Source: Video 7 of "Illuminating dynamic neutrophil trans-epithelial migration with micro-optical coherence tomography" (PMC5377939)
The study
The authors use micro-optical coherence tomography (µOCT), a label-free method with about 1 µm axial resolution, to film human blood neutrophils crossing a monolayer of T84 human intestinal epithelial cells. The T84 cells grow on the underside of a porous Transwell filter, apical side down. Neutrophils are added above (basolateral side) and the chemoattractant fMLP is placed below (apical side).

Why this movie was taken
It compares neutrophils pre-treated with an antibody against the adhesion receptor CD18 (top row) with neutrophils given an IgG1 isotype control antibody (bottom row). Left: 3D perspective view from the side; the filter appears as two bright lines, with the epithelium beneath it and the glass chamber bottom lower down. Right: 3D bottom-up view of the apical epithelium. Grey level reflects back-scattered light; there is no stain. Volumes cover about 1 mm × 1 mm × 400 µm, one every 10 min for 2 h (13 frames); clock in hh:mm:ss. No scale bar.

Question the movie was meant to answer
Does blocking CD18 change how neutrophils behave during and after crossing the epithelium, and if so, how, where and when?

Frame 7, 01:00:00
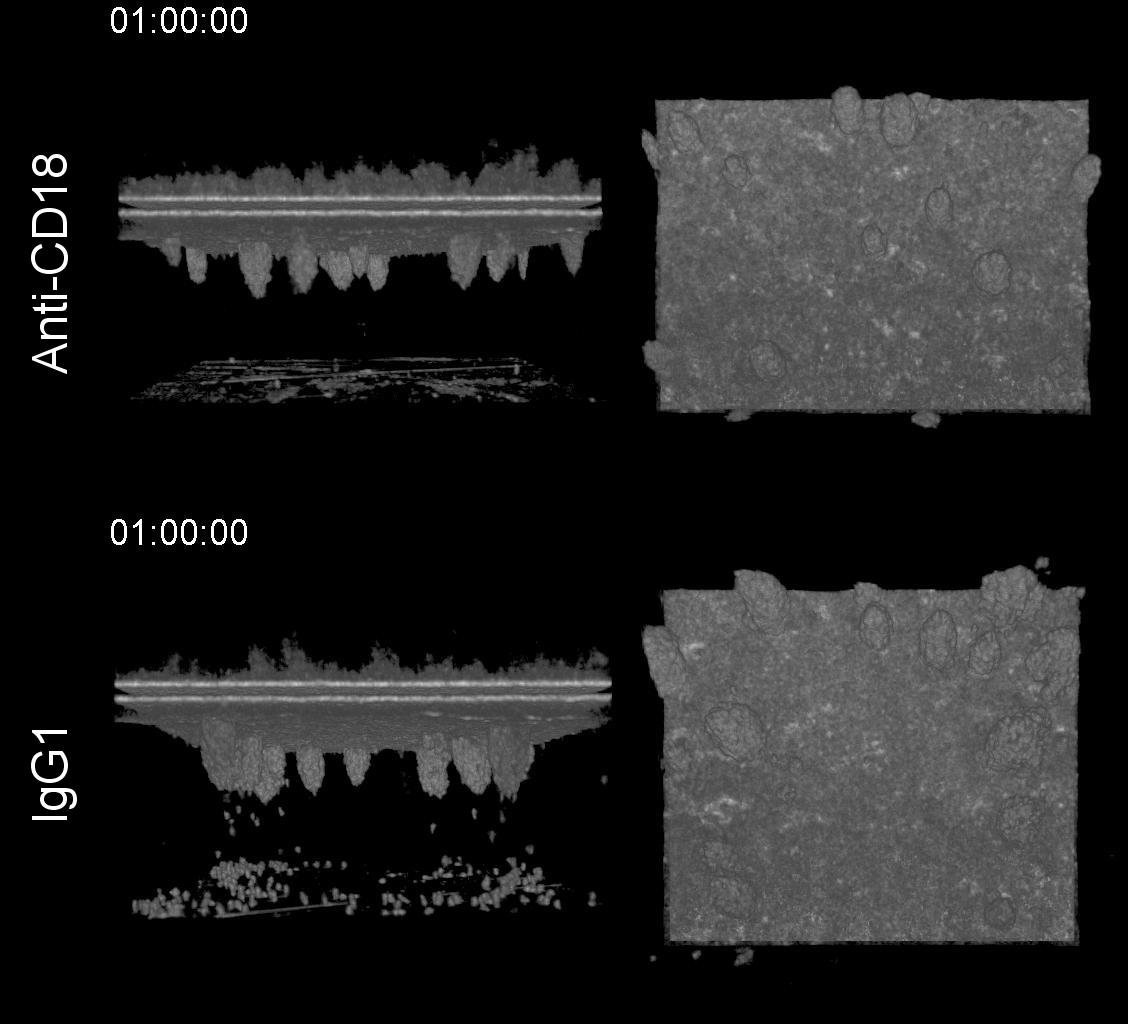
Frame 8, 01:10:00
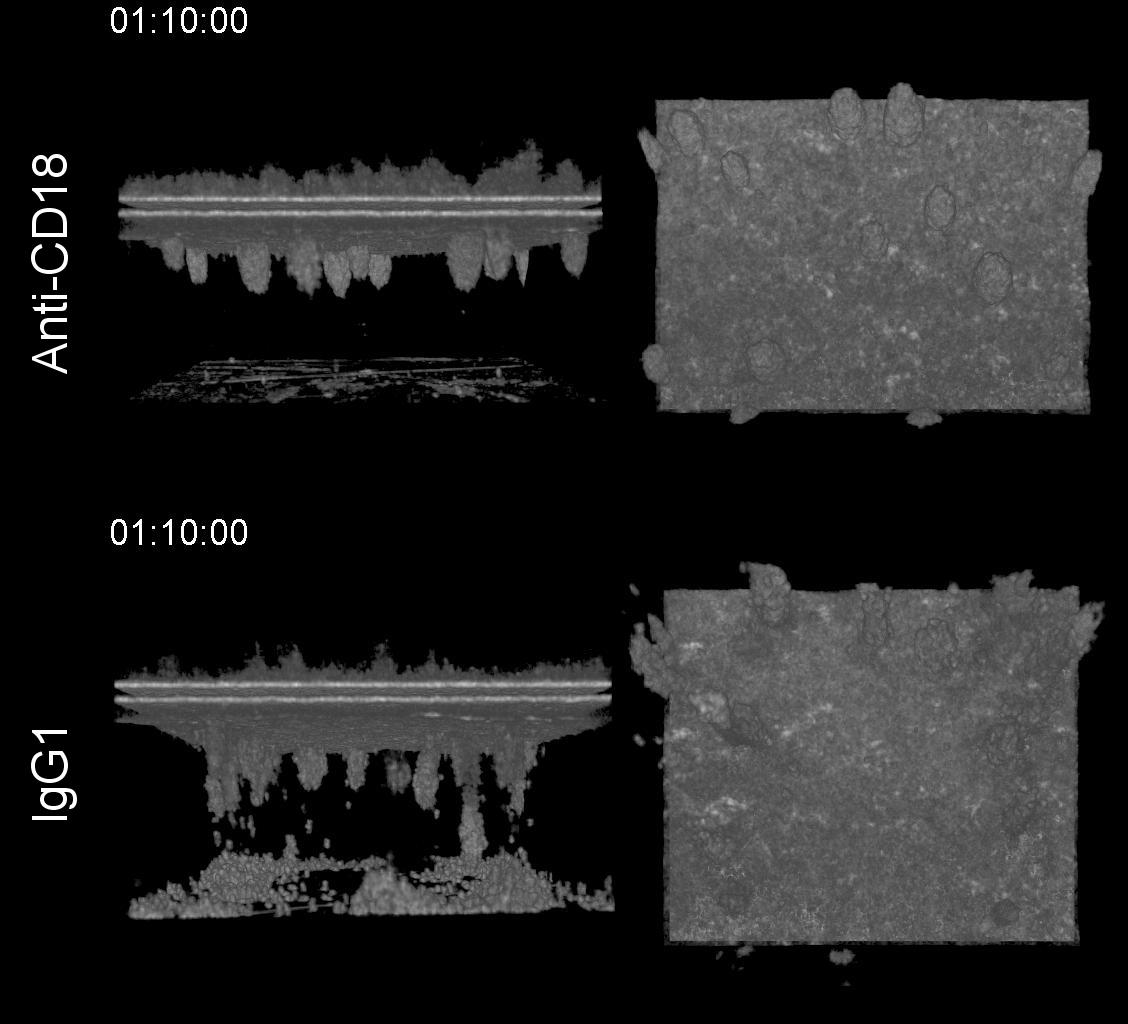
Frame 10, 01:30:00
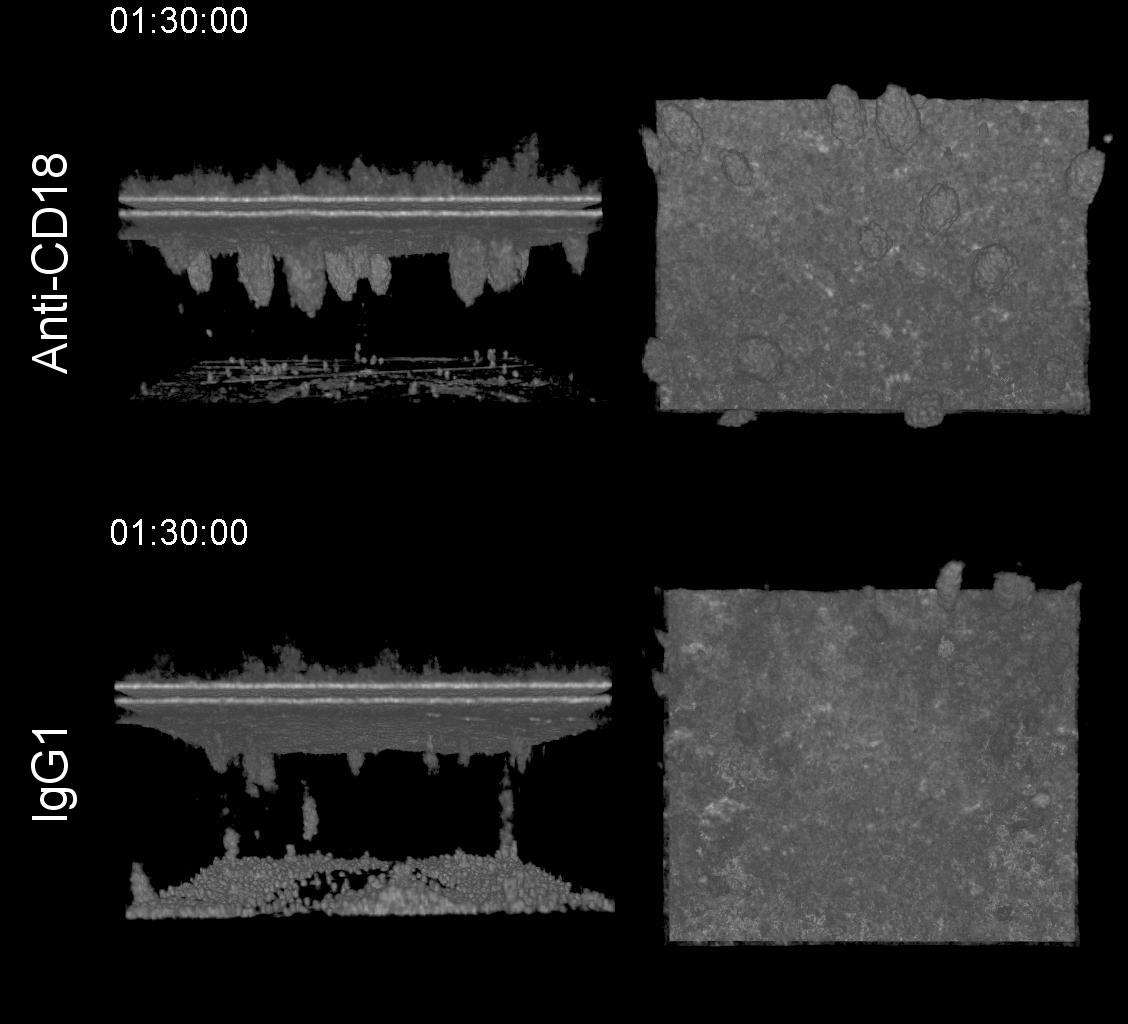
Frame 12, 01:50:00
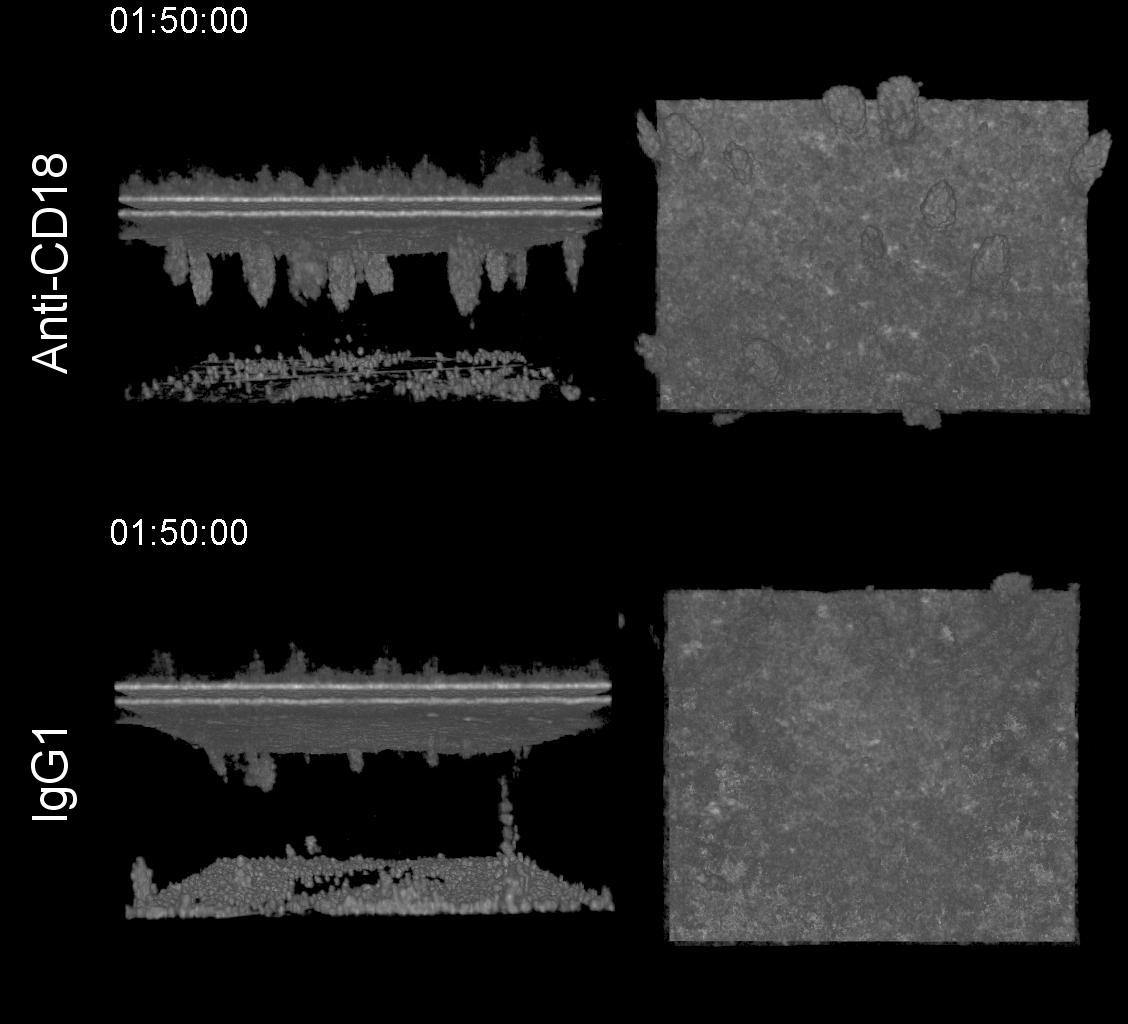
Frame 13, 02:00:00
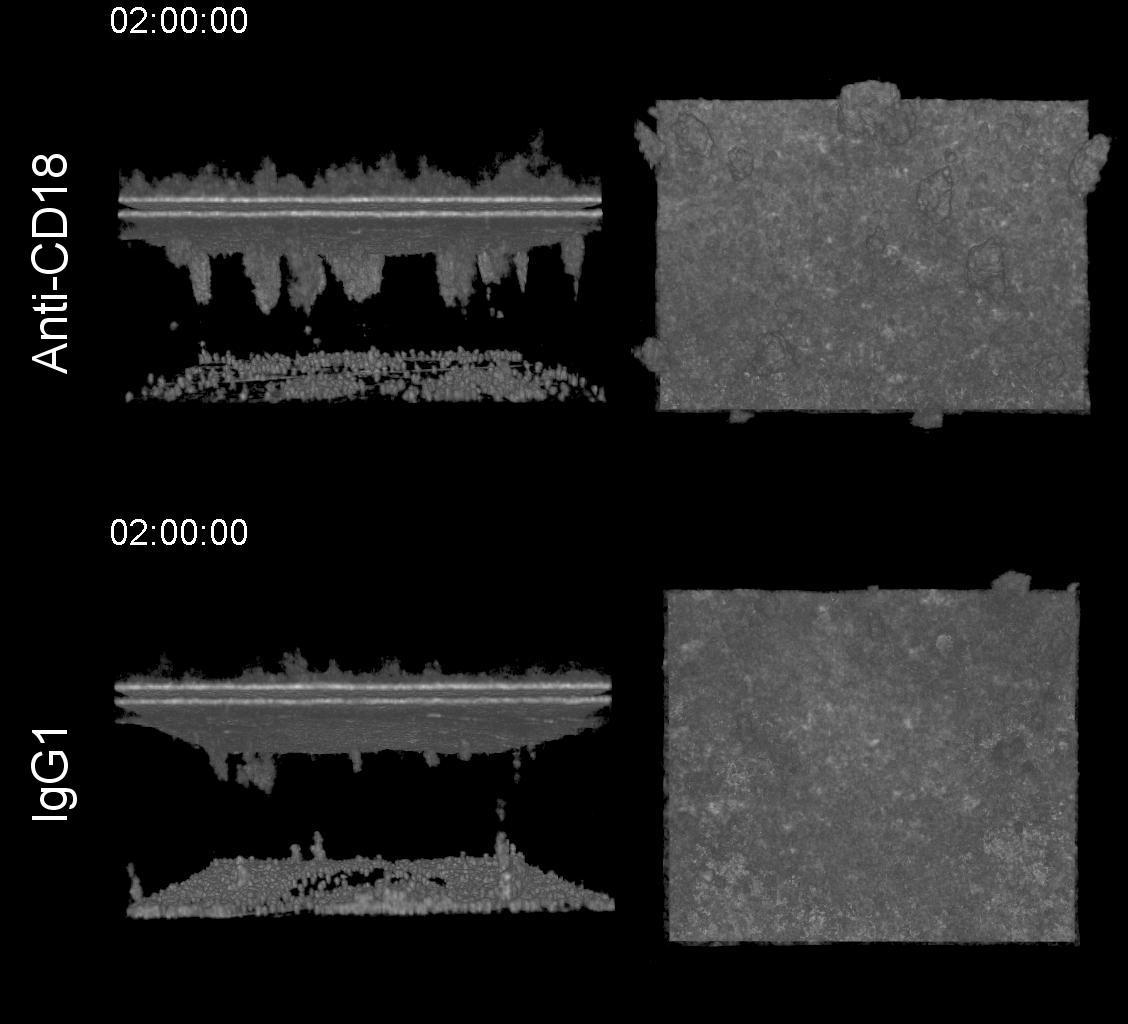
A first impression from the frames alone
A neutrophil column bridges the chamber for at least 30 minutes, then beads and breaks. Seen: the column spans the chamber at 01:20 and 01:30, thins and looks bead-like toward its top at 01:40-01:50, and is a floor stump with fragments above at 02:00. Known: free neutrophils should sink this distance within minutes. Inference: something carries load along the column, such as cell-cell adhesion, extracellular DNA, mucus or a fibre. The fragments still suspended at 02:00 hint at a strand too weakly scattering to see.

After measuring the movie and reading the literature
A neutrophil column stands for half an hour
In one control-antibody well, one thin column of neutrophils stayed at the same spot between the gut-cell layer and the glass in four scans over 30 minutes, but it was seen joined to the layer in only two of them, and whether sticky cells, a nearby fibre or something else held it up was not tested.

What held the column up was not tested, and cannot be tested from this movie: there is no DNA or mucus stain, no flow and no fast imaging at the site. The case rests on 1 column in 1 well.

What is seen: in the isotype-control well, hanging neutrophil clusters dissolve between about 01:00 and 01:20. Under one cluster tip a thin column of cells reaches the glass floor and is present in 4 of 4 volumes from 01:20 to 01:50, mostly gone by 02:00. Drift is negligible. The first reader's continuous bridge of 30 minutes is too strong. A connected path to the epithelium is found in only 2 of the 4 frames, 01:20 and 01:40, and at 01:50 a clear gap lies above the column at every threshold tried.

Volumes take 12.8 s and come ten minutes apart, so a falling clump can look like a bridge once. Two such bridges occur elsewhere, one in each well, each for one frame. Four catches at one place are harder to explain that way. A steady rain would need thousands of cells by my estimate, while the carpet beside the column does not rise from 01:30. Yet two results go against a static string: the beads are not conserved between frames, and the cells hanging directly above shrink from 463 to 135 px between 01:40 and 01:50. Some feeding from above remains possible.

The reader's idea that load travels along the column is partly supported. Tension is not needed at 01:50, when the column stands on the floor. One shorter stack stands unattached in 5 of 5 frames. Both lean the same way by 5-8 px before 02:00, while the carpet stays still. Flow bending flexible stacks is an inference. The fragments at 02:00 could be sinking.

A confounder was missed. A bright rod lies near the future foot from the start, and at 00:50 has lifted, its upper end inside the later column footprint. It cannot be followed after 01:10, but may have seeded the column.

The authors print the column in Figure 5 without comment, and state that crossed neutrophils stay adhered to each other and later aggregate below. Cohesive apical clusters are known in airway models too. What is left as new is a description of one persistent column. Cohesion is the likeliest cause, at about 55%. Scans every few seconds at 70-120 min in a rod-free well, with a DNA stain, would decide.

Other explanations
1. Cells on a debris fibre, alone or as core (about 20%). For: a bright rod lies on the floor at x 477-503, y 866-903 from t=0; at 00:50 it has lifted and tilted, upper end at about x 507, y 836, inside the later column footprint; the bottom-up view shows a bright rod at the matching corner in that frame; an elongated object is on the floor again at x 485-517 at 01:00. Against: only about 45 px long; depth match approximate; not identifiable after 01:10; foot barely brighter than carpet (97-104 vs 93-95); the left stack has no visible fibre.
2. Continuous or repeated rain or feeding of cells from the site above (about 12%). For: beads not conserved; local source shrinks about fourfold between 01:40 and 01:50, and the column is separate in 2 of 4 frames. Against: a packed column of roughly 70-150 cells with a 20-40 s transit (Stokes, about 5 um/s, all inferred) would need thousands of cells in 30 min, while the whole hanging signal is flat (1117, 1131, 1017 px, frames 10-12) and the carpet beside the column does not rise (2683, 2678, 2691, 2658 px, frames 10-13). That carpet measure is a silhouette and cannot see infill. Cells newly crossing the epithelium could refill the source.
3. Extracellular DNA or mucus strand (about 10%). For: stump and fragment shift together by about 5 px; faint signal in gaps. Against: no stain; the unattached left stack leans the same way, which suggests flow; faint signal may be compression.
4. Artefact of rendering, drift or an OCT tail (about 3%). Against: bare rod gives no tail at 0-40 min; shape evolves; drift negligible; present in printed Figure 5.

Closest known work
Nearest: PMC5377939 (source, opened). Same: crossed neutrophils cohere in clusters, detach, aggregate on the floor; the column is in its Figure 5. Left as new: only the description of 1 persistent column and 1 standing stack.
PMC5557980 (opened, passages): same laboratory, airway epithelium; apical clusters shed single cells toward fMLP and form larger cohesive masses with P. aeruginosa; no column in the passages read; its videos were not available.
PMC7406857 (opened, passages): clusters on RSV-infected airway cells, smaller with an LFA-1 inhibitor; no column in the passages read.
PMC4965216 (abstract only): CD13 and homotypic neutrophil aggregation.
PMC8298094 (abstract only): chromatin release in zebrafish neutrophil swarms.

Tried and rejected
Against the reading: (1) bead tracking failed; (2) the connectivity test joined column to epithelium in only 2 of 4 frames, so the 30 min bridge was withdrawn; (3) the local source shrank while the column stood, so the rain or feeding rival was raised from 8% to 12%; (4) transient bridges elsewhere, 2 seen, show that one frame alone means little.
Inconclusive: column not visible in the bottom-up view, floor apparently clipped; brightness test for a buried rod; depth of column and rod only approximate.
Rejected as untestable: that the 02:00 fragments are suspended rather than sinking, since there is one 12.8 s volume and no later frame.

